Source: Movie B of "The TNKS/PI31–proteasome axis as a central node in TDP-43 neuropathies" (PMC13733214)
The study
The authors express forms of TDP-43, a protein linked to ALS and frontotemporal lobar degeneration, in cell lines and mouse neurons, also use a TDP-43 mutant mouse, and examine proteasome activity, assembly and movement in axons.

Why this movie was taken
It is the GFP-TDP-25 condition, with a GFP-only neuron (Movie A) as its control. Primary cortical neurons from wild-type E16.5 mouse brain were transfected at day 5 in vitro with GFP-TDP-25 (TDP-43 amino acids 175-414) and imaged live two days later, after 1 h in 1 µM MV151. MV151 is a fluorescent probe that binds the catalytic subunits of active 20S proteasomes; the red signal is taken to be MV151. No green GFP channel is visible in the frames seen. Single panel, spinning-disc or widefield time-lapse (the methods mention both). Nothing in the frames labels the cell body, axon or direction of transport. The printed clock runs from 0:00 to 1:42 over 52 frames, about 2 s apart (the methods state 0.5 s per frame for tracking). Scale bar 10 µm.

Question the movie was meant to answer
How do MV151-labelled 20S proteasomes behave over time in a neuron expressing GFP-TDP-25?

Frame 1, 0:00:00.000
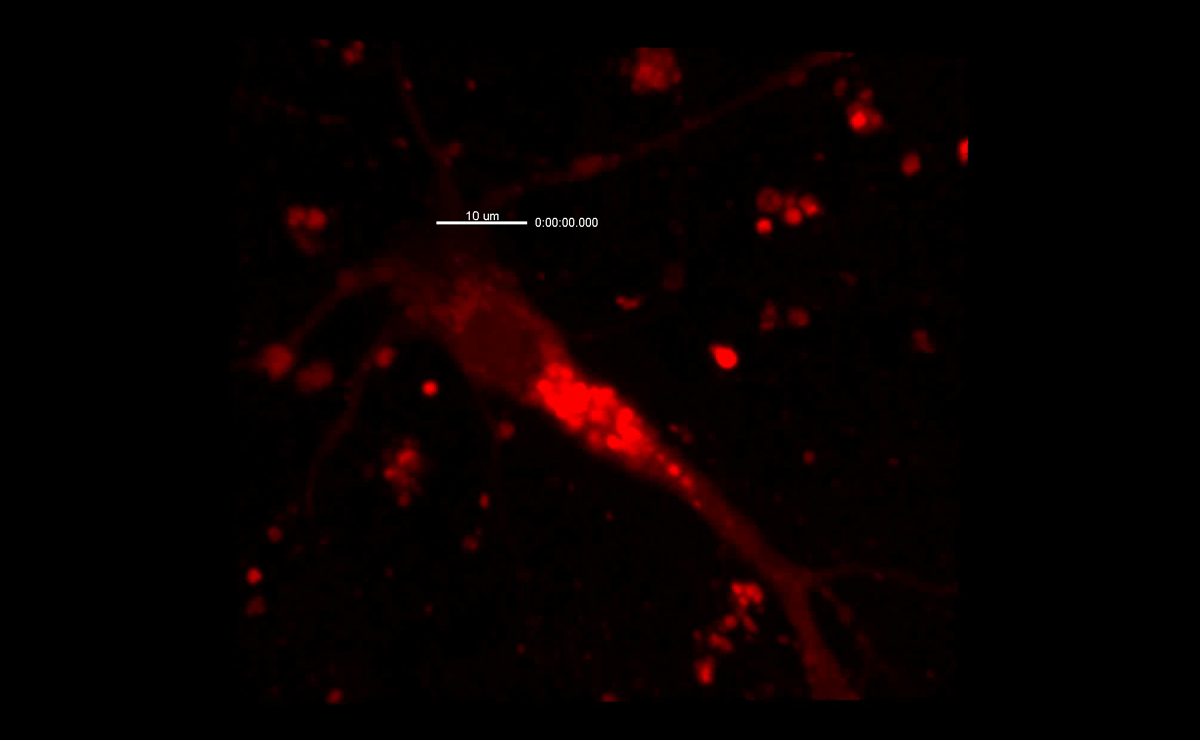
A cultured cortical neuron degrades much of its unwanted protein with proteasomes. The 20S core is a barrel holding the catalytic subunits, and regulatory caps feed it substrates. MV151 binds those catalytic sites, so it reports active cores. Other work shows that proteasomes diffuse through cytosol and nucleus, and that some ride along axons on microtubule motors, often with membrane vesicles. TDP-25, a C-terminal TDP-43 fragment lacking the nuclear localization signal, tends to aggregate in cytoplasm. The experiment asks whether proteasomes still move when it is expressed.

At the start, this neuron holds its MV151 signal in two forms. A faint pool fills the soma and neurites, as expected for dispersed proteasomes; it is patchy in the perinuclear cytoplasm and smoother in the processes, and a dimmer oval in the soma is probably the nucleus. Much brighter granules pack one side of that oval, at the base of the thickest process, with a few strung out in single file where it narrows. Each granule is about a micrometre across, far larger than one 20S particle, so it must hold many proteasomes or be a probe-filled compartment such as a lysosome. Related probes leave some weaker nonspecific perinuclear staining even when proteasomes are blocked (PMC6710370). The process tapers and branches like an apical dendrite, though its identity is unmarked. Bright clusters outside the cell are probably debris or neighbouring neurites. One frame cannot show movement, or link the cluster to TDP-25.

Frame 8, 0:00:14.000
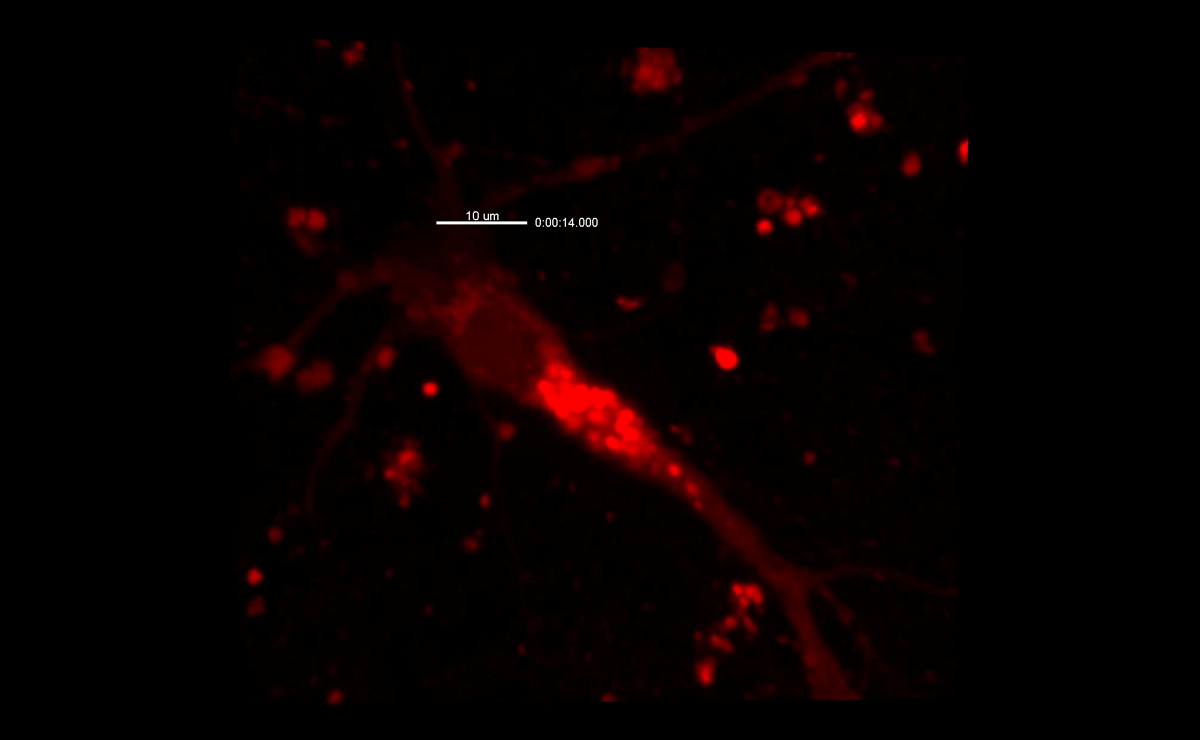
Most of the MV151-bright granules stay close to where they were over these 14 s, so this neuron is holding them at the base of the thick process rather than sending them steadily outward. The packed granules only jostle, shifting by less than about a granule's width as small gaps between them open and close. Such confinement could come from crowding, tethering or opposing motors, and these frames cannot separate those causes.

In the single file where the process narrows, the second granule moves roughly 0.7 µm away from the soma, most of it in the first 2 s, and then pauses. Its brighter neighbour on the soma side and a third, dimmer granule farther out hold still, so whole-cell drift is an unlikely cause. A brief motor-driven step along a microtubule is plausible, but a single short displacement could also be confined wandering. On the soma side of the brightest granule, a dimmer one goes the other way: after 0:06 it appears to slip about 1 µm back against the cluster within one frame, unless it left focus. At 0:14 another dim granule lies between the cluster and the file.

The diffuse pool looks unchanged, which does not mean its proteasomes are immobile: individual particles exchanging within an even pool would leave no visible trace. Without the GFP-only control, the limited movement cannot be assigned to TDP-25.

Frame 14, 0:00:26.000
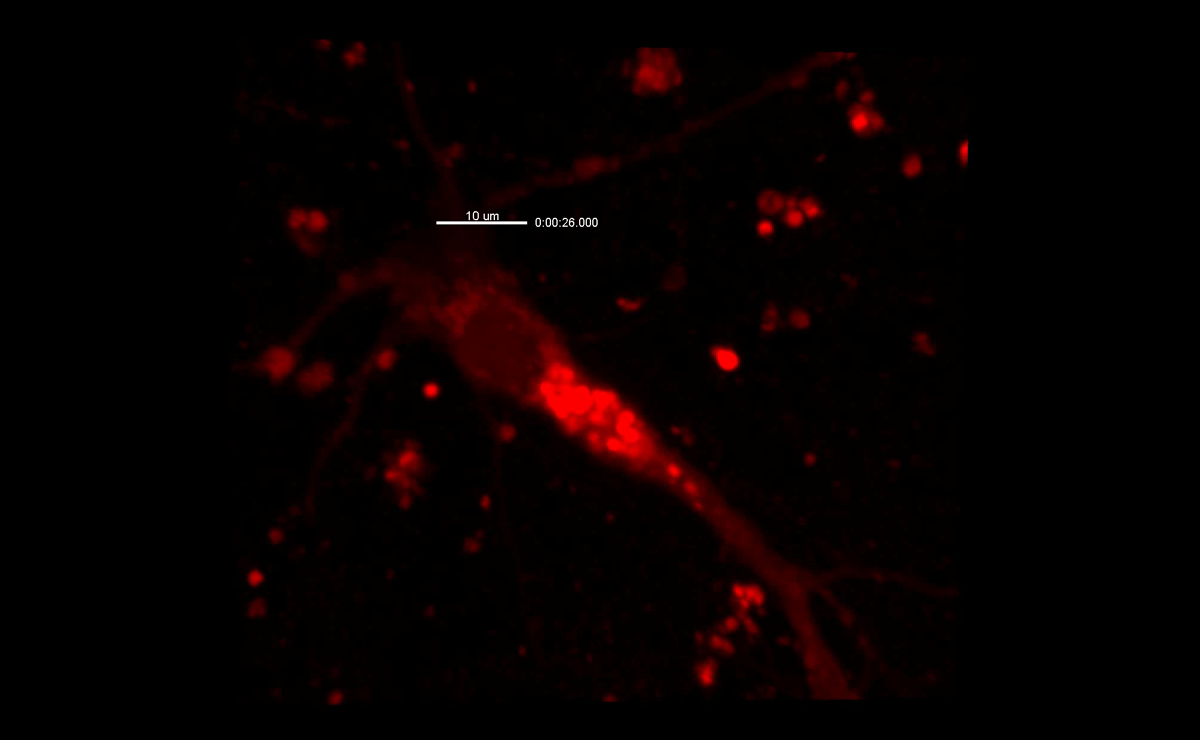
The neuron still packs most MV151-bright granules at the base of the process, but dimmer granules now move along it in both directions. The one that lay between cluster and file at 0:14 passes beside the brightest granule and parks just beyond it by 0:24, having gone about 2 µm outward at about 0.2 µm/s. Farther out, a very faint speck heads toward the soma, covering about 1 µm between 0:22 and 0:26. Movement over more than a granule's width, past neighbours that hold still, fits motors pulling cargo on microtubules of mixed polarity, as dendrites have in other work, better than crowded jostling. The speeds are below the roughly 1 µm/s typical of fast transport.

The granule that stepped outward earlier stays paused, keeping about the same spacing from its brighter neighbour, so its own step has not become a run.

Within the cluster, granules on the soma side shift by a fraction of their width and come to overlap in a broader bright patch, while a gap opens slightly beside it. This is probably crowded organelles or assemblies jostling, since the saturated signal cannot show whether any fused. The diffuse pool is steady, so no net redistribution of labelled proteasomes is detectable, and a role for TDP-25 remains untested here.

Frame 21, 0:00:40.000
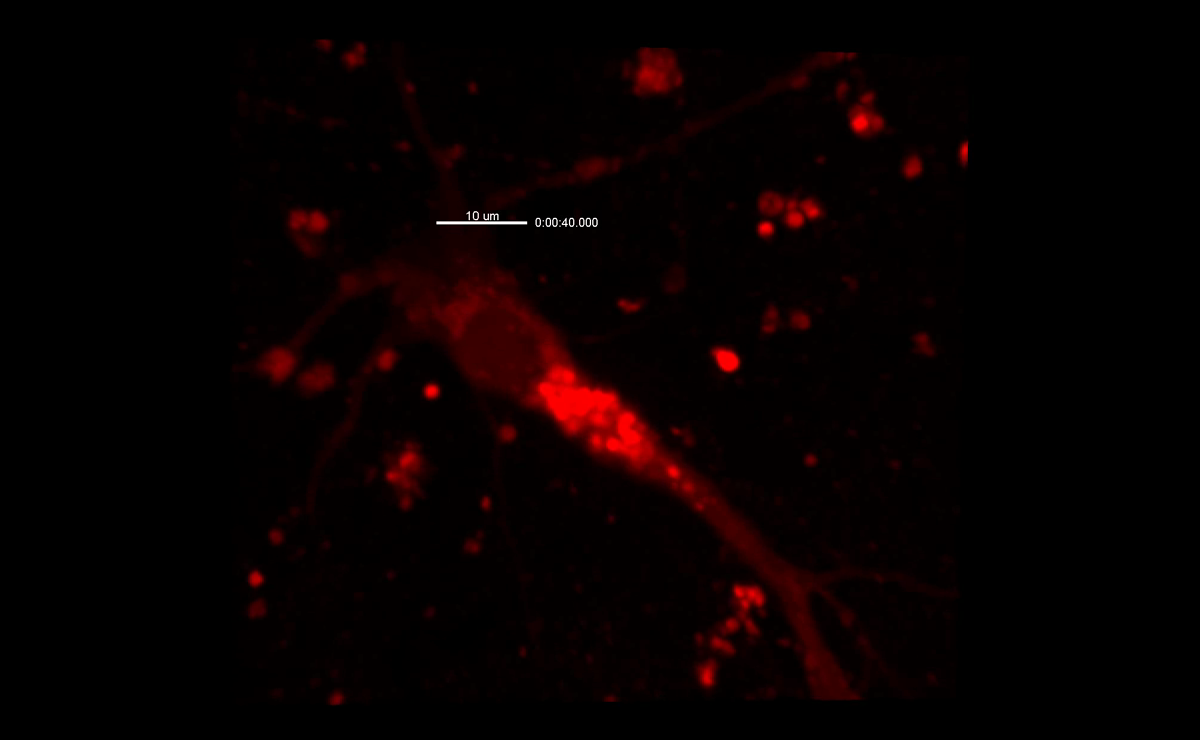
The neuron still holds its packed MV151-bright granules at the base of the thick process, while a faint speck completes a run toward them. It slows from its earlier pace, travels a further 1.2 µm or so between 0:26 and 0:38, and comes to rest next to the third granule of the file. With its earlier movement that makes about 2 µm toward the soma at roughly 0.1 to 0.2 µm/s, a persistent, one-way path that suggests a slow motor-driven carrier. Its contrast is low, so it may be a small vesicle or assembly holding few labelled proteasomes.

In the file, the granule that had stepped outward slips about 0.3 µm back toward its soma-side neighbour and looks dimmer. The neighbour hardly moves, so the granule itself has slipped back. A shift this small fits confined wandering, or a tether or opposing motors pulling both ways. Its dimming could be a change in focal depth rather than loss of active proteasomes. The dim granule that had passed the brightest one stays parked between the two.

Within the cluster, the gap beside the broad bright patch closes again, so the earlier opening was reversible jostling and not the start of dispersal. The diffuse pool remains steady. Large packed granules are poorly mobile here, but dim carriers are not, and this does not show whether TDP-25 affects either.

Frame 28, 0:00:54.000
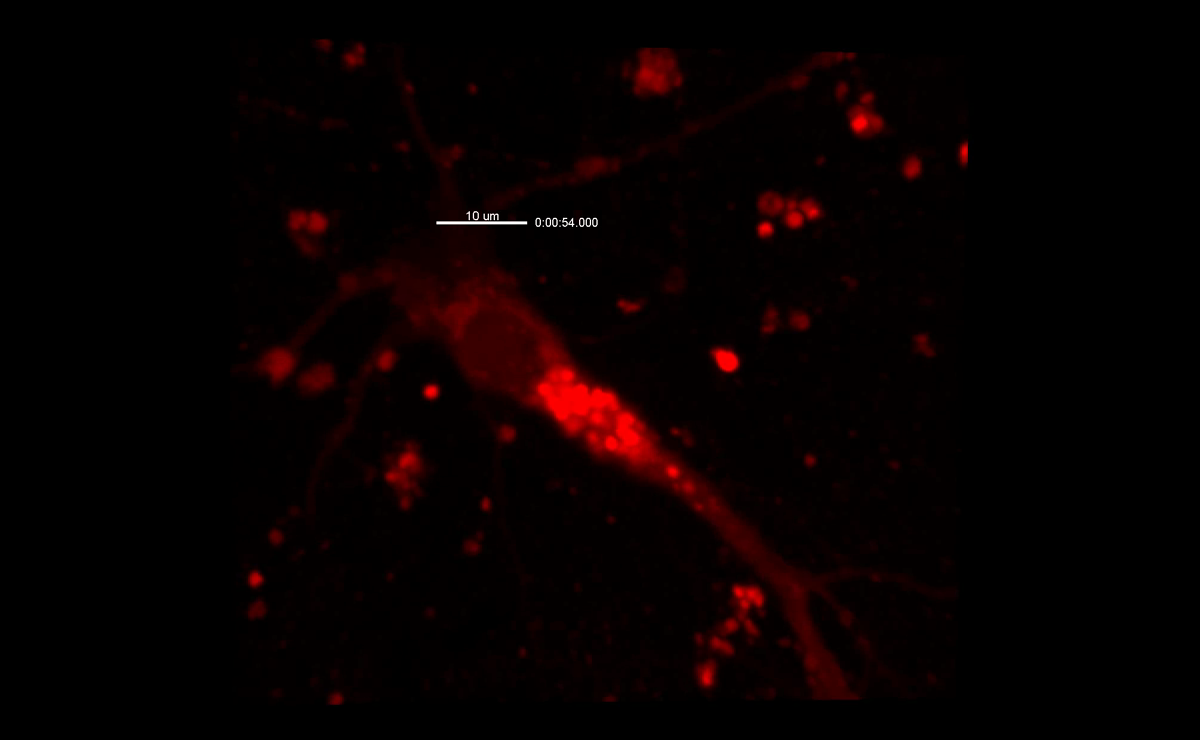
The neuron keeps its packed MV151-bright granules in place, while two dim bodies meet and part beside the third granule of the file. Around 0:42 a second dim body comes up against the speck that had arrived from farther out, and together they look like one brighter granule. By 0:54 this has drawn out into two, one staying put and the other about 0.6 µm farther from the soma. Two carriers may have overlapped and separated again, or may have briefly joined and split; the images cannot tell overlap from fusion.

The granule that had slipped back stays beside its brighter neighbour, and neither makes another clear step, which favours a tethered, crowded or long-paused state for these two.

Inside the cluster, granules shift by a fraction of their width, and a dark gap deepens between a round granule and the bright mass on its distal side. This continued rearrangement suggests the granules are not locked into one rigid aggregate, but they are probably too crowded or tethered to travel far. The diffuse pool and the dimmer, presumed nuclear oval keep their contrast, so active proteasomes show no detectable net shift between them.

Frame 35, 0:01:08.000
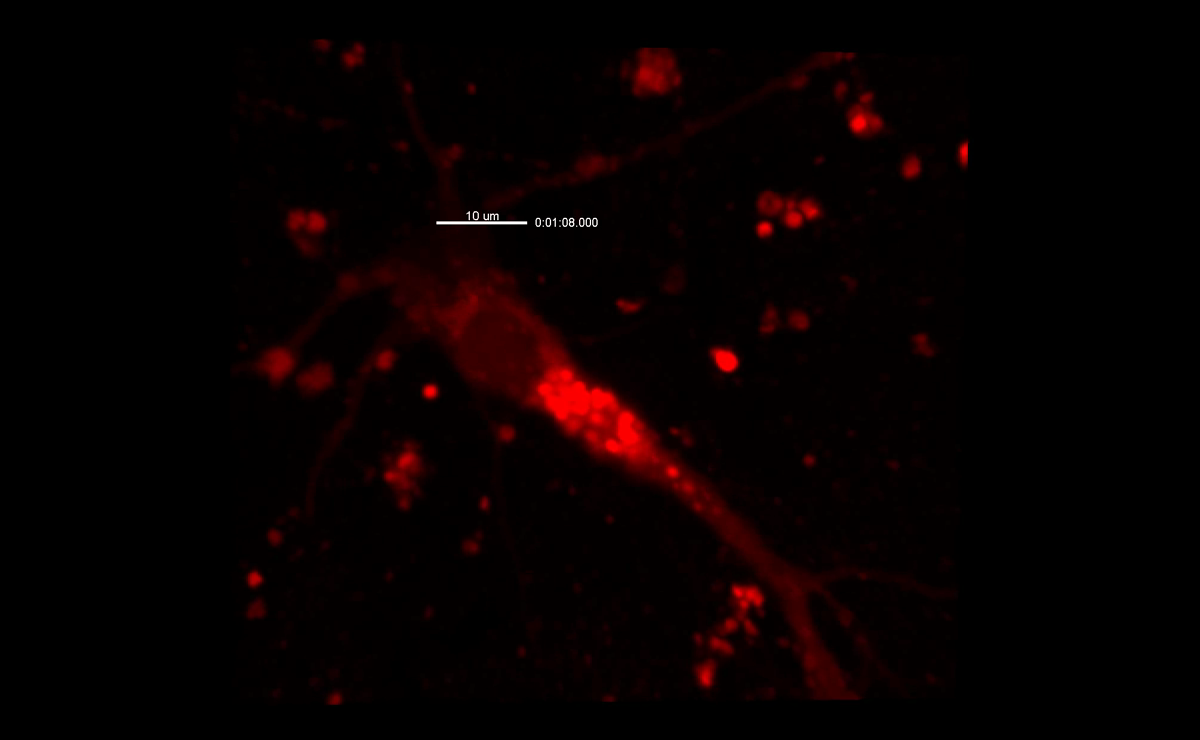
The neuron still confines its packed MV151-bright granules, but at least two dim granules are now travelling in its processes. The one that separated beyond the file at 0:54 keeps creeping outward, by about 0.4 µm, leaving its former partner behind. On a thin side branch beyond the process's branch point, a granule that had stayed almost still sets off toward that branch point and covers about 1.2 µm by 1:08, mostly after 1:00, at up to 0.2 µm/s. Movement in opposite directions in different processes rules out drift, and fits slow motor transport better than random jostling, although both distances are still short.

At the distal end of the cluster, neighbouring granules shift by a fraction of their width and largely close the dark gap seen at 54 s, forming a more continuous bright patch by 1:08. Saturation and changes in depth could make separate granules look joined.

In the file, the brightest granule holds its place and its dimmer neighbour makes no clear step. The neuron therefore shows two kinds of behaviour at once, with caged or tethered granules in the cluster and file and slowly moving ones outside it. Whether TDP-25 contributes remains unknown.

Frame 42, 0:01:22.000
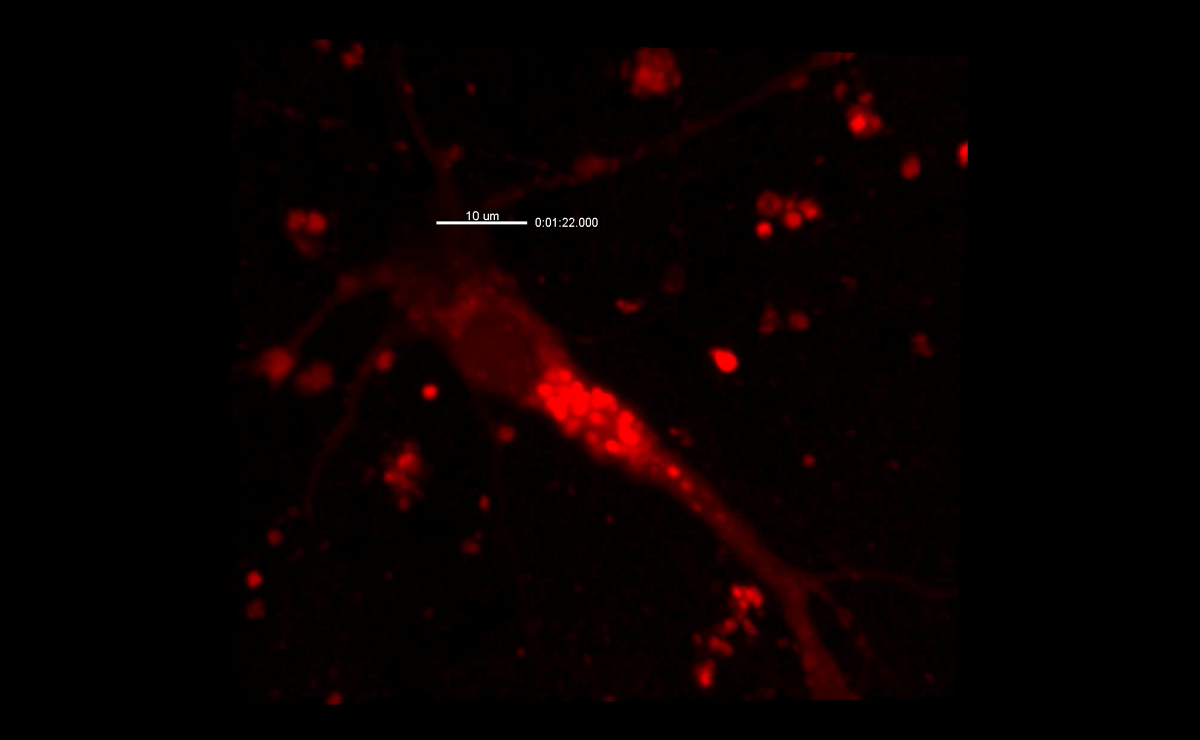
The neuron continues to hold its packed MV151-bright granules at the base of the process, while the most striking motion is a dim granule running back toward them. The granule that had passed outward at 0:14 to 0:24, and parked for about 50 s between the first two in the file, leaves at about 1:14, passes beside the brightest granule again and is on its soma side by 1:20. It covers about 2.5 µm toward the soma at roughly 0.3 to 0.4 µm/s. An outward run, a long pause and a return along the same route suggest cargo held by motors of both directions.

Beyond the file, the outbound granule advances another 0.8 µm or so, more steadily than before. On the side branch, the granule moving toward the branch point slows and stops near 1:18, after about 2 µm in all. The two brightest file granules move no more than a fraction of their width, so tethering or crowding still suits them.

On the soma side of the cluster, granules that formed a nearly continuous bright mass at 1:08 are more distinctly outlined by 1:22, with narrow dark gaps between some of them. At least part of that mass was therefore probably separate bodies pressed or overlapping in depth, although a slight focus change could also sharpen their edges. None of this shows what TDP-25 does.

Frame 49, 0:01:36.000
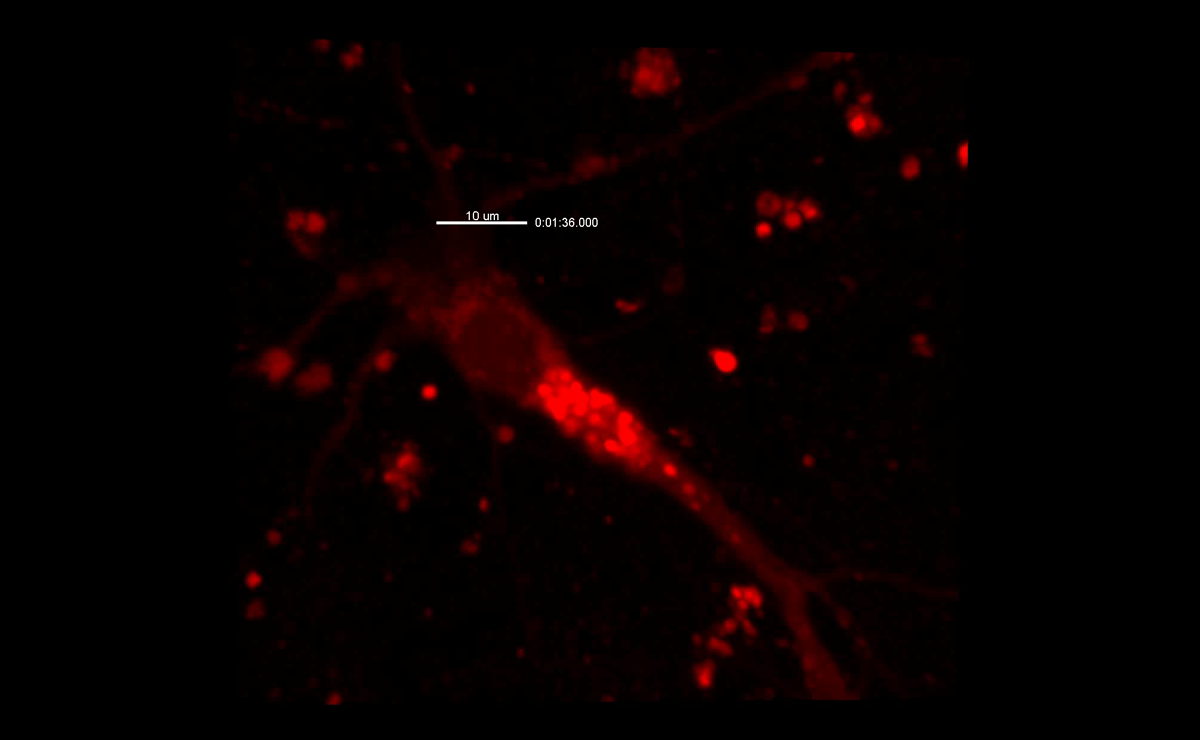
The neuron now moves one MV151-labelled granule clearly outward along the thick process. The dim granule that had been creeping beyond the file since 0:54 speeds up at about 1:24, covers some 2.5 µm in 10 s at about 0.25 µm/s, and then stops abruptly near 1:34. It can be followed in every frame, so it is one body and not a second speck coming into focus. Slow creep, a faster run and a sudden stop are what a motor-driven carrier with changing engagement would show, although its speed is below typical fast transport and the motor is a guess.

At the same time, the dim granule that had turned back past the brightest one reaches the edge of the cluster by about 1:28 and merges with its outline. Labelled cargo therefore moves both ways in this process within the same few seconds.

The two main file granules also part: the brightest slips about 0.4 µm toward the soma while its dimmer neighbour shifts a similar distance outward, widening the gap. Independent tethers, local cytoplasmic wandering or short motor pulls could explain that.

Inside the cluster, the distal patch stays joined and no granule visibly breaks away. Confinement describes the packed granules and not the dim carriers; TDP-25's part remains untested here.

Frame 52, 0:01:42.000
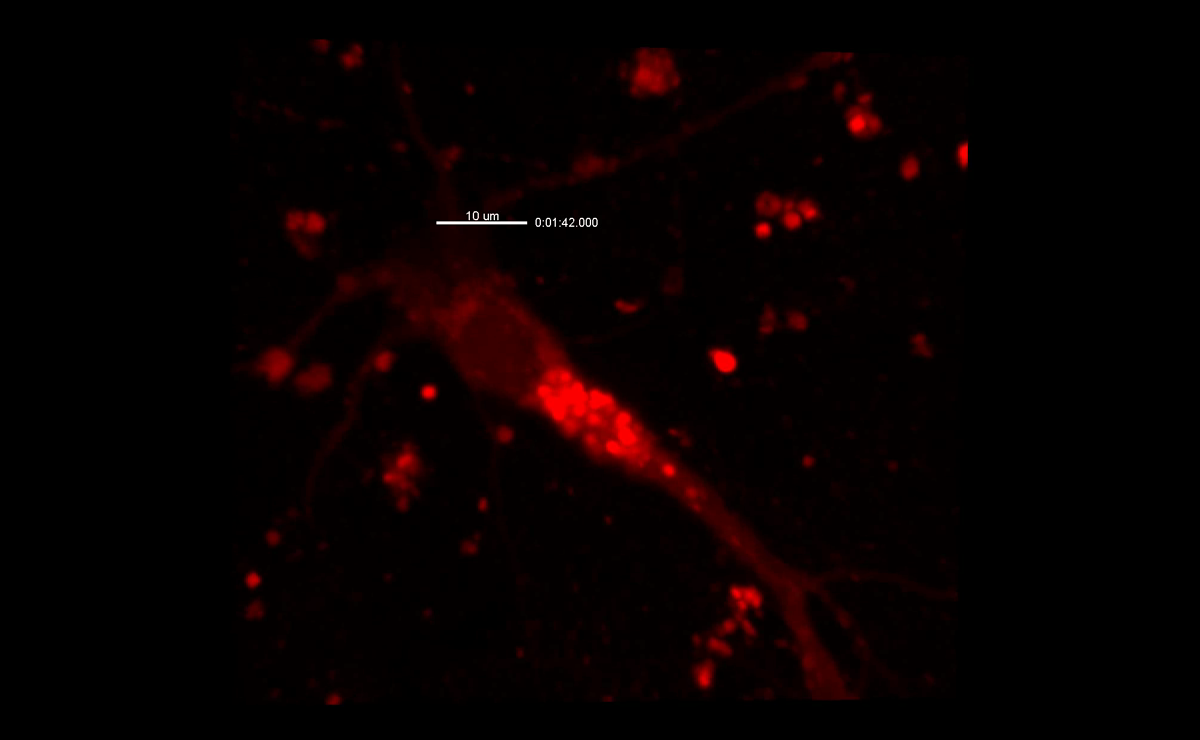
The neuron ends the recording with its MV151-bright granules still packed at the base of the process and none of the large ones visibly escaping. In the file, the dimmer granule moves another half micrometre outward while the brightest one stays put. Their gap therefore widens further, and the dimmer granule closes on the third granule, which barely moves. This continues its earlier outward drift at about 0.1 µm/s, which could be a slow motor pull or loosely tethered wandering.

The carrier that ran outward along the process stays where it stopped and fades a little, so it has paused, and its dimming probably reflects a small change in depth. In the cluster, the distal patch narrows between two lobes, so it probably contains separate bodies rather than one fused mass.

Over 102 s, large packed granules jostle locally while a few dim granules make slow runs of about 2 to 4 µm in both directions, separated by long pauses. MV151-labelled material is therefore still transported in this neuron, over short distances. Individual proteasomes in the diffuse pool remain untracked, and saying whether TDP-25 reduces transport requires comparison with many GFP-only neurons.

